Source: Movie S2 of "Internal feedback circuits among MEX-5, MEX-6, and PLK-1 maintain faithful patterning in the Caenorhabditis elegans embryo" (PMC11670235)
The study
The authors tag the related proteins MEX-5 and MEX-6 at their endogenous genes, film them in early C. elegans embryos, and use mutants, RNAi, FRAP and simulations to study how they become distributed. Both proteins have two CCCH zinc-finger (ZF) domains that bind RNA.

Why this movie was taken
It compares the two proteins and two ZF-swap chimeras in divisions from the 4-cell stage (cells ABa, ABp, EMS and P2; not labelled in the frames). Green is mNeonGreen (mNG) fused to the protein named above each panel; brightness reports its level. Panels: A (top left) mNG::mex-5; B (top right) mNG::mex-6; C (bottom left) mNG::mex-5(MEX-6 ZF), MEX-5 carrying the MEX-6 ZF domains; D (bottom right) mNG::mex-6(MEX-5 ZF), the reverse swap. Ant. and Post. mark anterior and posterior. Epifluorescence time-lapse. Frame interval and scale are not given; whether the panels are time-aligned, or some loop or hold, is unsure.

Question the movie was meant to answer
How does the level of each tagged protein behave in the different cells over time, and does swapping the ZF domains matter?

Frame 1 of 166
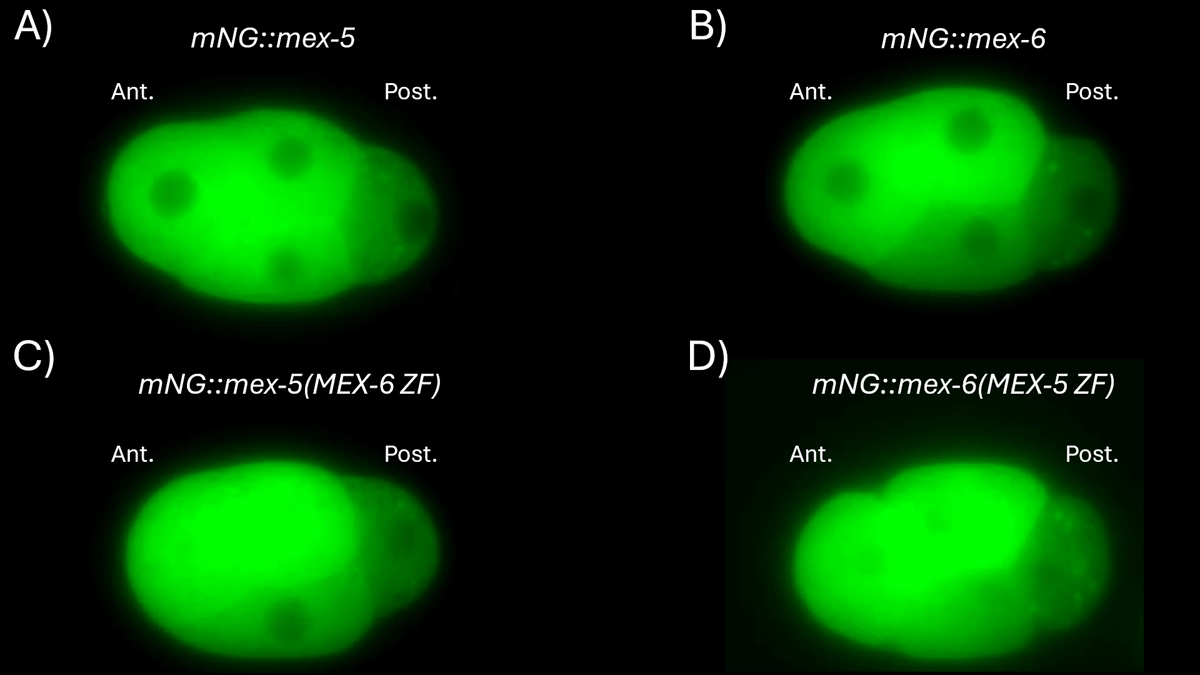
These are four 4-cell embryos in which MEX-5, MEX-6 or a zinc-finger chimera has been inherited unequally, mostly by the somatic cells. From known anatomy, ABa lies anterior, P2 is the small posterior germline cell, and ABp and EMS lie between them.

In other work, PAR-1 phosphorylation in the zygote loosens MEX-5 from slow, RNA-containing complexes at the posterior. The faster-diffusing protein there is then retained anteriorly, so AB inherits most of it. MEX-5/6 help restrict germline proteins such as PIE-1 to the P lineage, and are needed for somatic cells to make ZIF-1, a ubiquitin-ligase adaptor that binds a PIE-1 zinc finger (PMC6288838). MEX-5/6 are thought to be later ZIF-1 targets themselves. Swapping the fingers therefore tests whether they, or the rest of the protein, set each pattern of partitioning and loss.

All four fusions are now abundant in the AB cells and low in P2, where small bright puncta are probably P granules. EMS differs: it nearly matches the AB cells for MEX-5, but is clearly dimmer for MEX-6 and both chimeras. AB signal is saturated in those three embryos, so the true contrast is larger than it looks. Interphase nuclei appear as dark discs excluding the protein, though they are faint in the AB cells of the chimeras, perhaps from focus or cell-cycle stage.

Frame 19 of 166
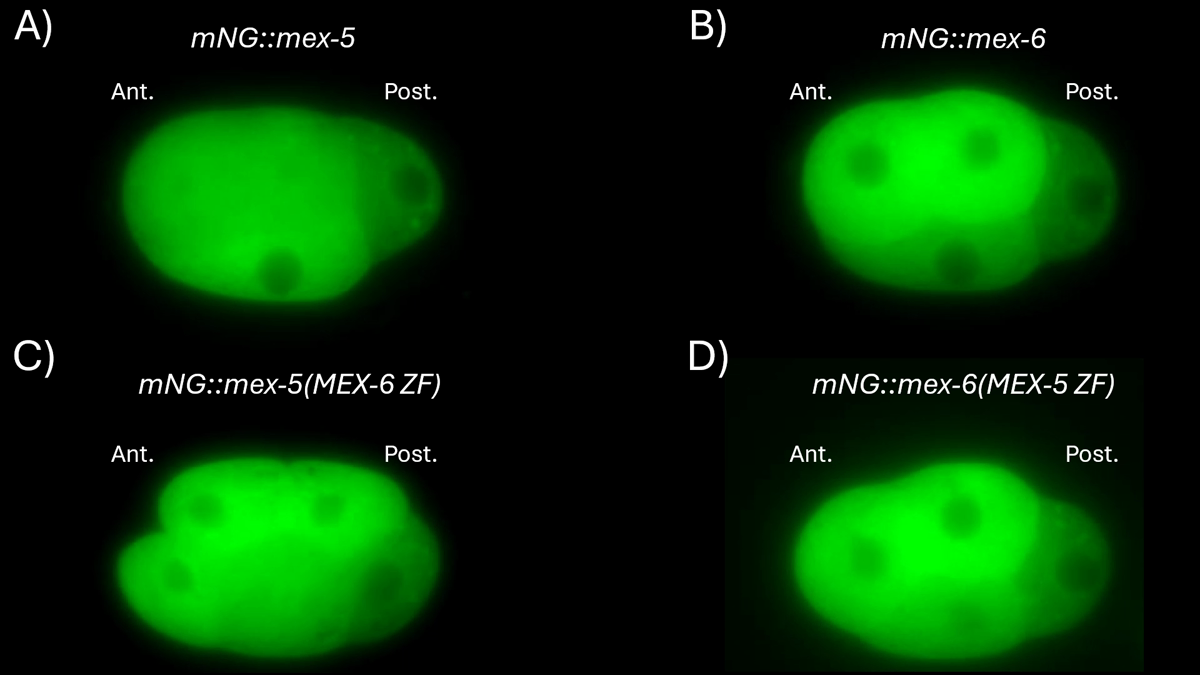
The AB cells are lowering MEX-5 while holding MEX-6 high. MEX-5 falls by about a fifth in ABa and ABp until EMS, which loses only about a tenth, is slightly brighter; P2 also changes little. Uniform bleaching would not single out AB, so early ZIF-1-dependent turnover is plausible, though focus and bleaching may contribute. MEX-6 stays abundant in the AB cells, with EMS still clearly lower.

In the mex-5(MEX-6 ZF) embryo, the AB cells first lack visible nuclei, then divide, and their daughters rebuild nuclei that exclude the protein. EMS then loses its nuclear outline, probably entering mitosis, while P2 keeps its nucleus: the expected AB, EMS, P2 order. The MEX-5 embryo's AB cells are probably just entering mitosis, whereas the MEX-6 embryo is in interphase. The reciprocal chimera is probably the youngest: its nuclei sharpen and enlarge, as after a recent division. Embryo stages therefore differ between panels. ABa dims by about a tenth in the reciprocal chimera while EMS does not, a small early shift. Loss cannot be judged in mex-5(MEX-6 ZF), because its dorsal AB signal is still saturated, so the effect of the fingers cannot yet be separated from age.

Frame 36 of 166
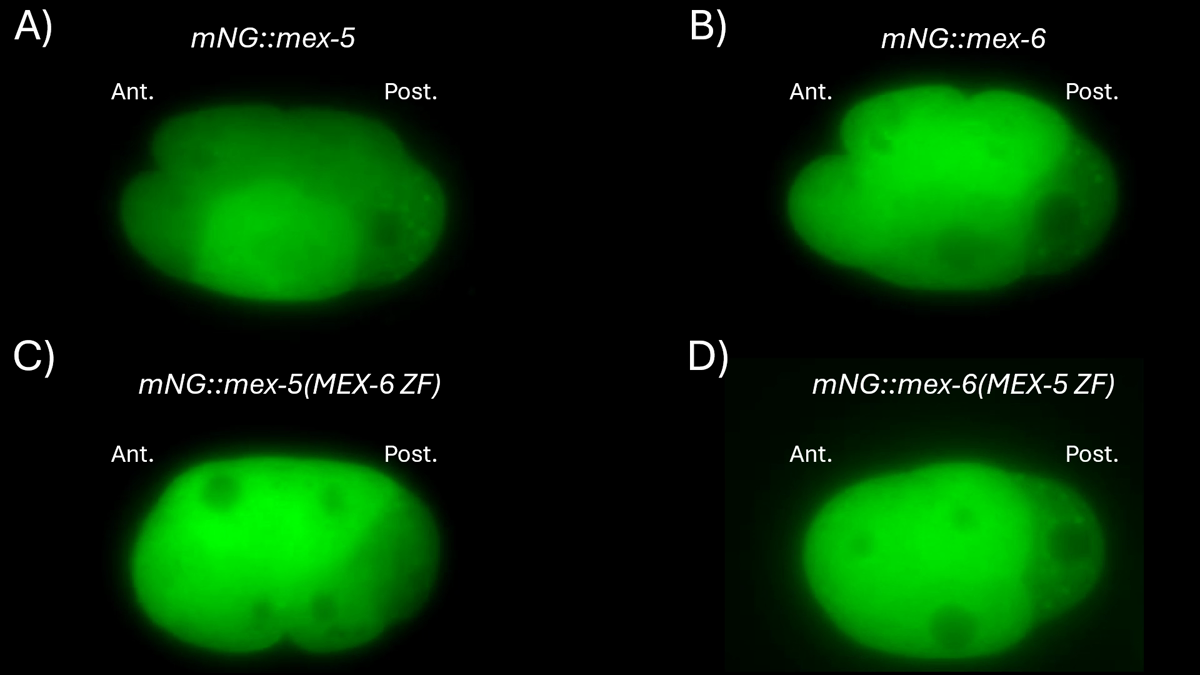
MEX-5 is being cleared from the AB lineage while EMS keeps it. The MEX-5 AB cells divide as expected, and their daughters end far dimmer than EMS, approaching P2. Cleavage splits cytoplasm without growth, so division alone should not dilute the protein. Thinner daughters could look dimmer, but MEX-6 AB daughters stay bright through the same division. AB-specific turnover, probably through ZIF-1, is therefore the better explanation. EMS has now lost its nuclear outline, probably entering mitosis.

The mex-5(MEX-6 ZF) embryo keeps bright AB daughters while EMS divides, and the two EMS daughters rebuild nuclei. At a comparable stage its AB cells thus retain protein more like MEX-6 than MEX-5, the first good hint that the fingers influence loss.

In the reciprocal chimera, AB nuclei shrink and fade, probably before division. EMS now nearly matches AB, so the initial contrast has narrowed, but its AB cells are not yet losing protein as MEX-5 did. Near-saturation could hide smaller differences.

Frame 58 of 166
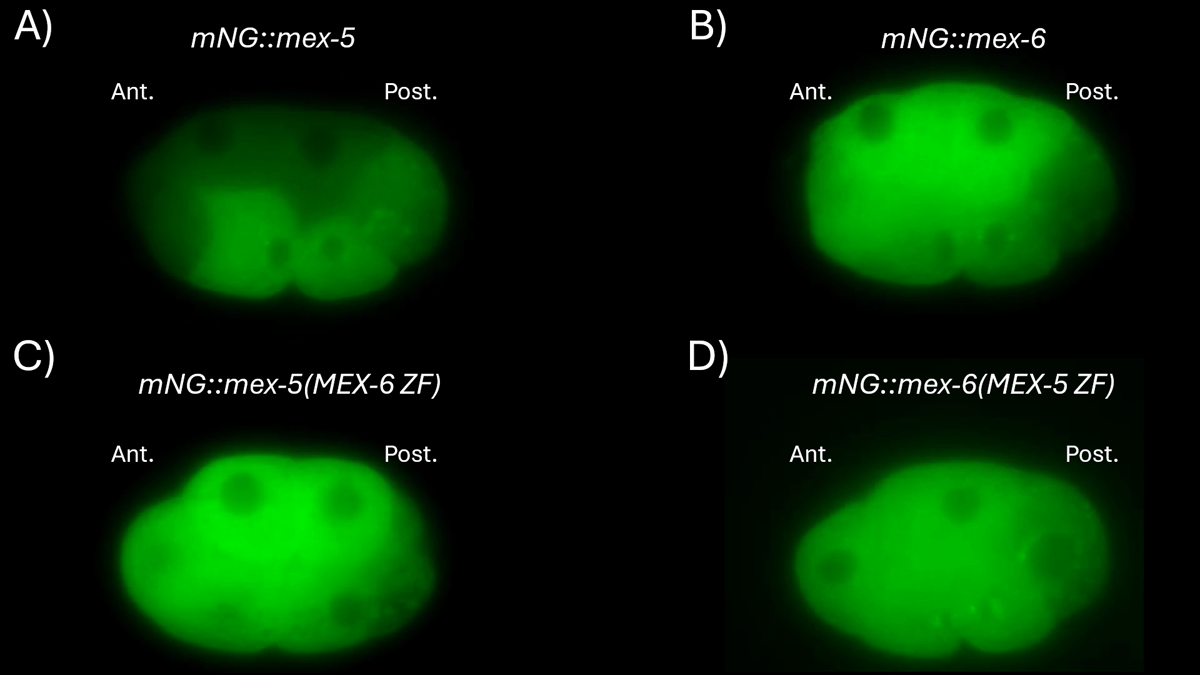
MEX-5 loss in the AB lineage has now passed the germline baseline: the AB daughters are dimmer than P2, while EMS passes substantial MEX-5 to both MS and E. In MEX-5 and MEX-6 embryos alike, EMS divides and both daughters rebuild nuclei, yet the MEX-6 AB daughters stay bright, so AB-specific turnover remains the best explanation. P2 loses its nuclear outline in both, probably entering mitosis.

During EMS division, paired bright foci separate and then flank the new nuclei, so they are probably centrosomes. MEX-5/6 bind PLK-1, which concentrates at centrosomes in other work (PMC7859328), so PLK-1 could bring them there.

The mex-5(MEX-6 ZF) AB daughters stay bright. P2 divides: a notch forms at the posterior end, and the bright puncta end up in the ventral-posterior daughter, as expected for P granules kept by P3. In the reciprocal chimera, AB and then EMS divide. Protein falls faster in the AB lineage, by about a fifth, than in EMS, by under a tenth, leaving them nearly equal. That loss is far weaker than MEX-5 showed in AB at this stage. MEX-5's fingers thus seem insufficient for full MEX-5-like clearance so far, though bleaching and shifting overlap between cells may contribute.

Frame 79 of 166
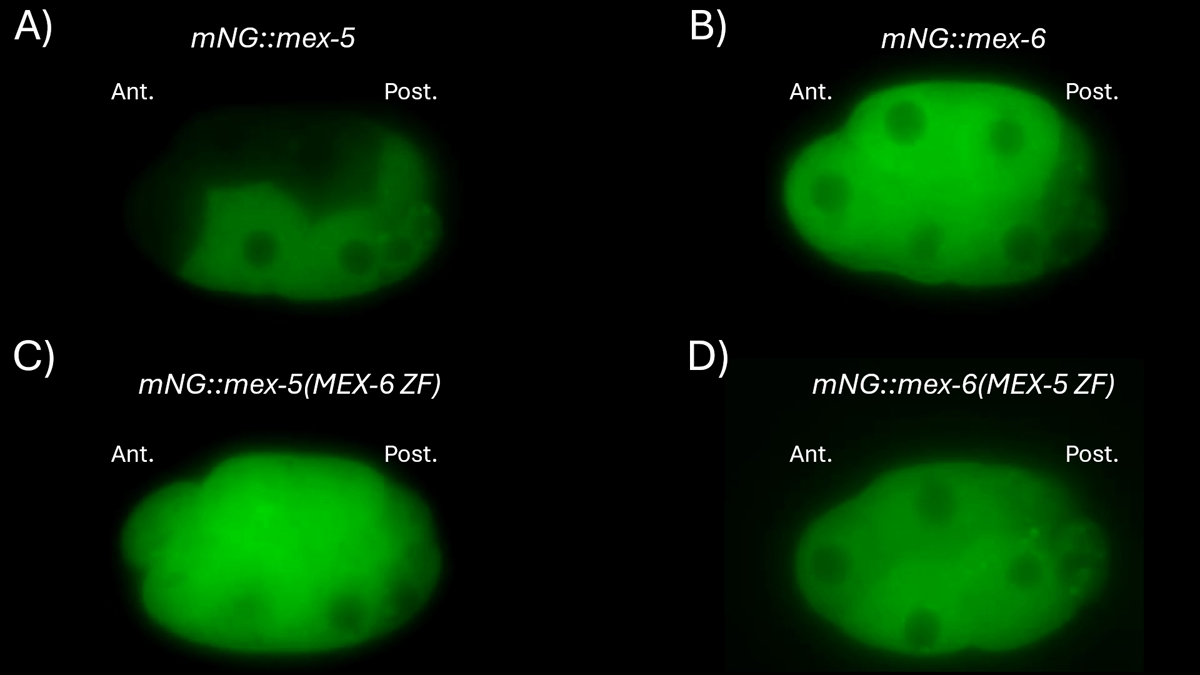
MEX-5 in the AB lineage is now down to about a quarter of its level in MS, whereas the MS and E cells and the P2 daughters keep it, so loss follows lineage rather than embryo age. P2 divides: the rounded dorsal daughter is C by position, and the smaller ventral-posterior daughter is P3. The bright puncta end up in P3 beside its new nucleus, supporting their identity as P granules. C looks brighter than P3 while it is rounded, but not once it flattens, so cell thickness could explain this and it is weak evidence for renewed partitioning of MEX-5 toward the somatic sister.

MEX-6 and mex-5(MEX-6 ZF) remain high in AB cells. In that chimera, AB nuclei disappear and protein briefly concentrates in their place, probably around the spindle or centrosomes, as these cells enter another mitosis; by the end a furrow splits the anterior AB cell. Such persistence this late strengthens the case that MEX-5's fingers are needed for timely clearance.

In the reciprocal chimera, P2 also divides and the AB cells become slightly dimmer than MS and E. MEX-5's fingers may therefore confer weak, delayed AB loss. Bleaching probably adds to the overall dimming.

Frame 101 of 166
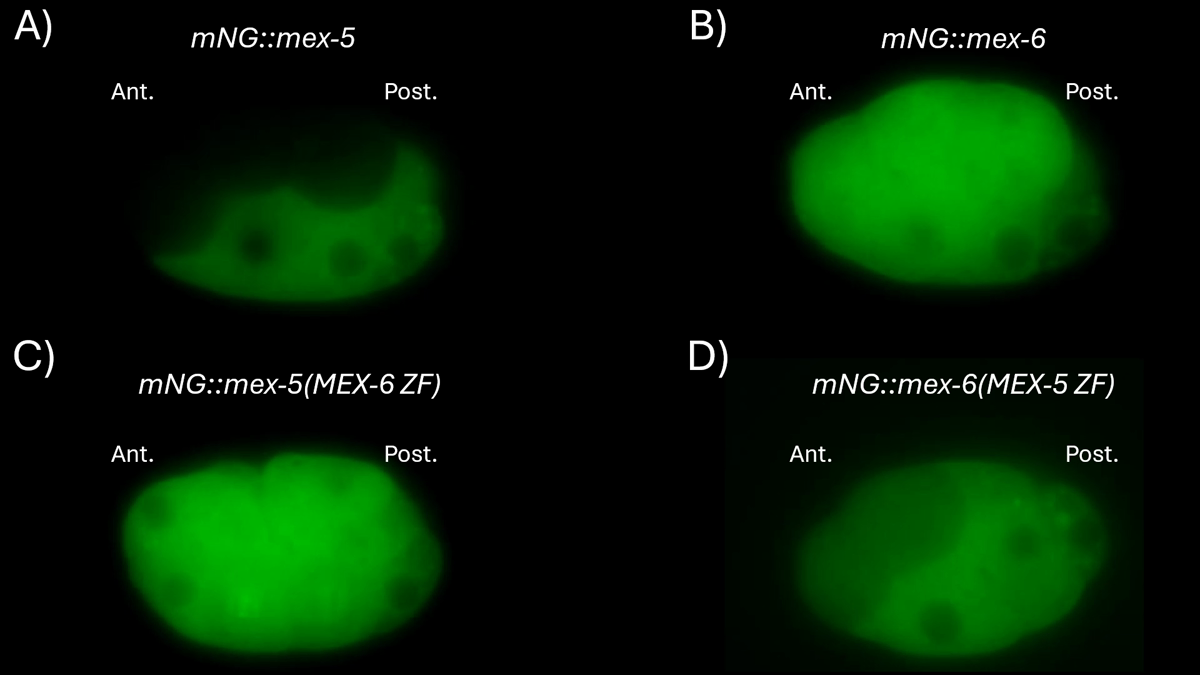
The reciprocal chimera, MEX-6 carrying MEX-5's fingers, is now clearly being cleared from the AB lineage. Its AB cells dim step by step while adjacent MS and E stay bright, so bleaching cannot explain the difference. AB nuclei fade near the end, probably at mitotic entry, but the loss is already under way. This strengthens the earlier hint: MEX-5's fingers confer AB-specific loss on MEX-6, though later and less completely than in MEX-5 itself, so the rest of the protein probably sets the rate too. ZIF-1 remains a plausible route, not tested here.

MEX-6 itself stays high as its AB nuclei disappear in turn, probably entering the same mitosis. The mex-5(MEX-6 ZF) AB cells furrow and rebuild nuclei, still bright; MS and then E lose their nuclei, and a bright focus near MS is probably a spindle pole.

MEX-5 persists in MS, E and C, whose borders mould around nearly invisible AB cells, probably rounding for division.

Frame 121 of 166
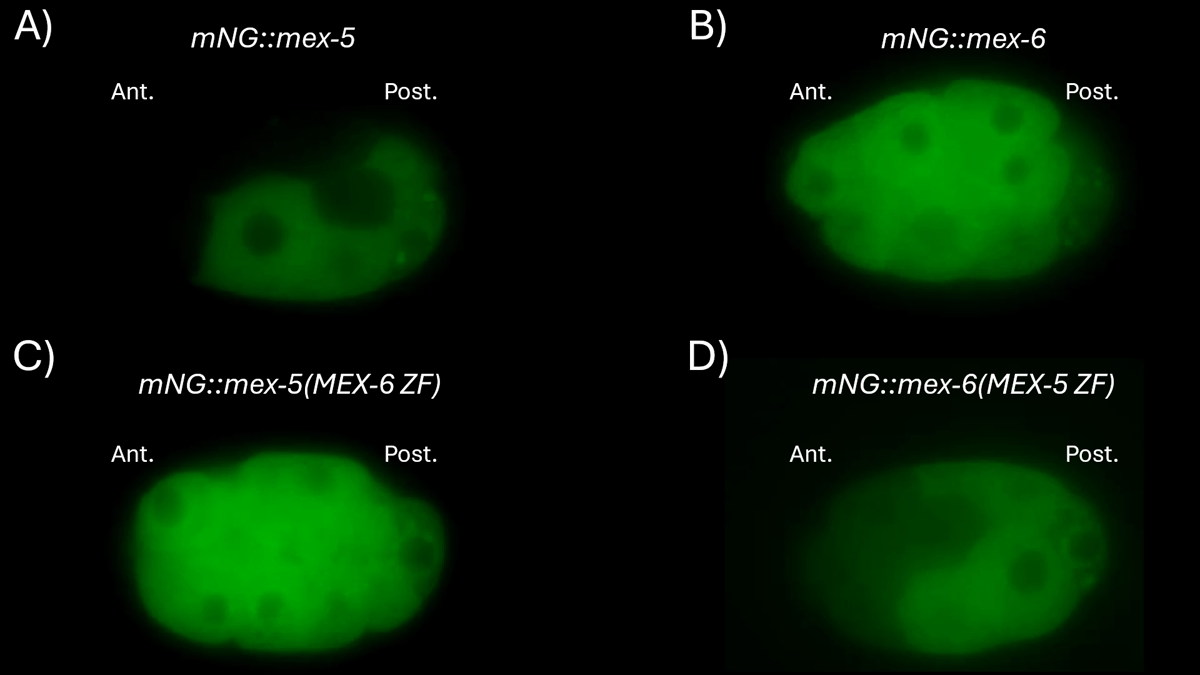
MEX-6 keeps its protein through another AB division. The AB cells furrow and their daughters rebuild nuclei that enlarge and exclude the protein. They dim by only about a tenth and remain brighter than the posterior cells, so this round of division does not trigger strong clearance. Bleaching, thinner cells or slow turnover could explain the dimming. The MS nucleus then fades, probably as mitosis begins; E's is lost from view a little earlier, perhaps through focus.

In mex-5(MEX-6 ZF), MS and probably E divide: small new nuclei form along the ventral side, while AB cells, already past their own division, stay bright.

The reciprocal chimera's AB cells keep dimming, to about half the level of MS, still short of MEX-5's near-complete loss. MS rounds and loses its nuclear outline while E keeps its nucleus, matching the usual MS-before-E order. Puncta ring the posterior germline nucleus, as expected for P granules docked at the nuclear envelope.

In the MEX-5 embryo, MS and C reshape around a smaller, rounded dark cell, probably a new AB daughter; MS retains protein.

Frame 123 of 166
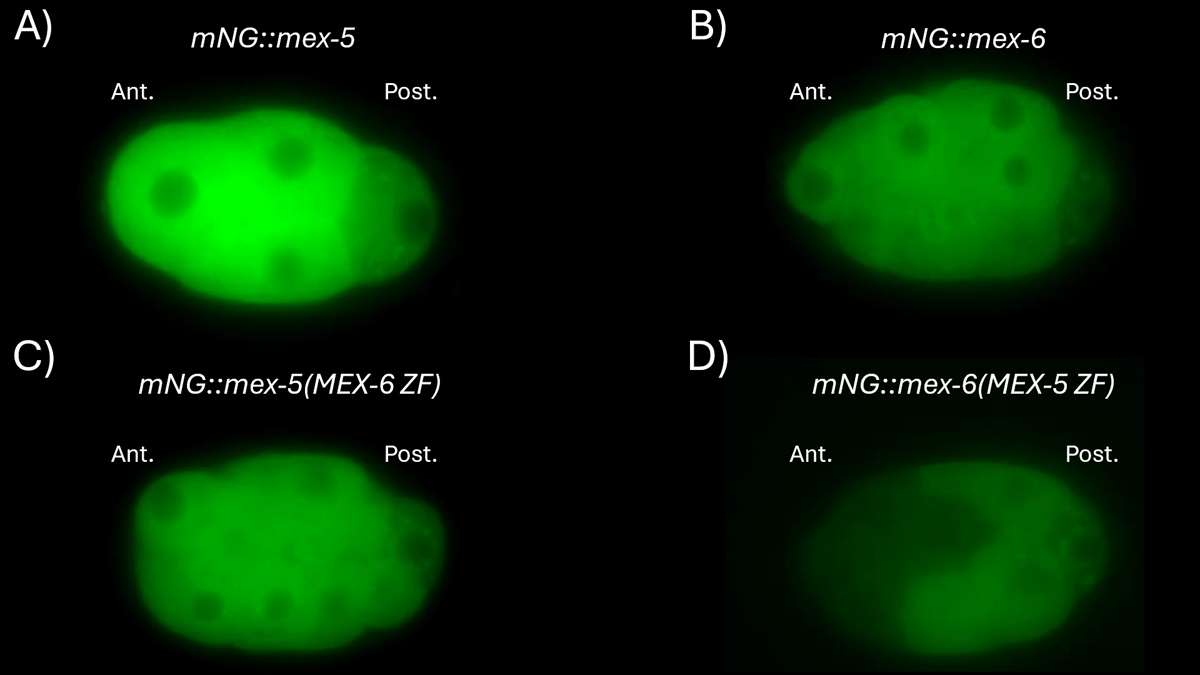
The MEX-5 embryo has not regained its protein: its clip has restarted at the 4-cell stage, with MEX-5 again abundant in ABa, ABp and EMS and low in P2. No embryo can rejoin its cells, so from here its frames no longer run alongside those of the others.

MEX-6 and mex-5(MEX-6 ZF) change little at the same moment. Each loses only about 2% of its overall signal, continuing the slow, steady decline of roughly 1.5% per image that both have shown throughout. Such a similar, gradual loss in two embryos is more like bleaching than regulated degradation, so contrasts between cells within each embryo are safer evidence than brightness over time.

The other embryos continue their divisions. In MEX-6, the ventral MS nucleus disappears as expected for mitosis. In mex-5(MEX-6 ZF), the new ventral nuclei become clearer and spread slightly apart, consistent with MS and E daughters re-entering interphase. In the reciprocal chimera, the E nucleus fades, so E probably follows MS into mitosis, while AB cells stay clearly dimmer than MS and E.

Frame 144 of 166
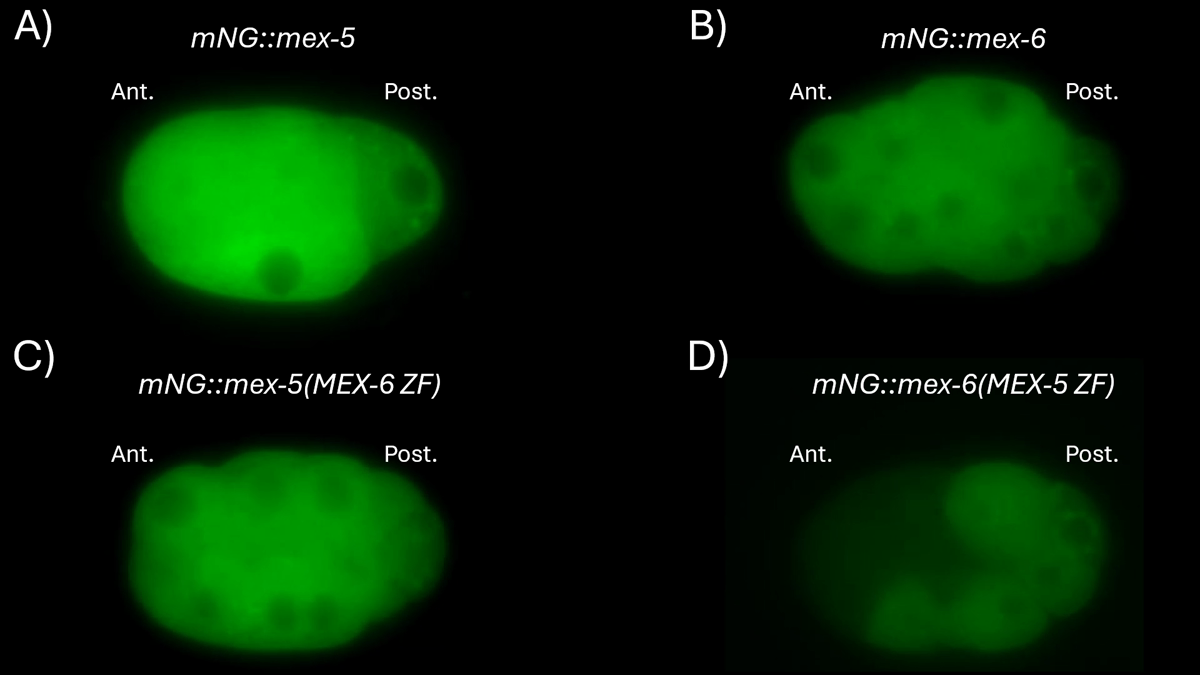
MEX-6 carrying MEX-5's fingers stays depleted in the AB lineage, but its loss there has levelled off. AB cells still hold about half the level of the MS-lineage cells, a ratio that no longer falls as both dim together, and less than half the level of C. The chimera thus reaches a MEX-5-like pattern later and less completely than MEX-5 itself, although scattered light from bright neighbours could inflate the AB residue. MS rounds up and divides into two rounded ventral cells; small new nuclei behind them suggest that E divides too. C then draws in, rounds and loses its nuclear outline, probably entering mitosis.

MEX-6 itself persists as its ventral cells furrow and small new nuclei form, probably in MS and E daughters. AB cells no longer stand out strongly, but there is no AB-specific loss. In mex-5(MEX-6 ZF), protein also stays nearly even across somatic lineages, while the germline nucleus fades, perhaps before division.

The replayed MEX-5 embryo shows its AB cells dimming below EMS as their nuclei disappear, so clearance starts before AB cytokinesis.

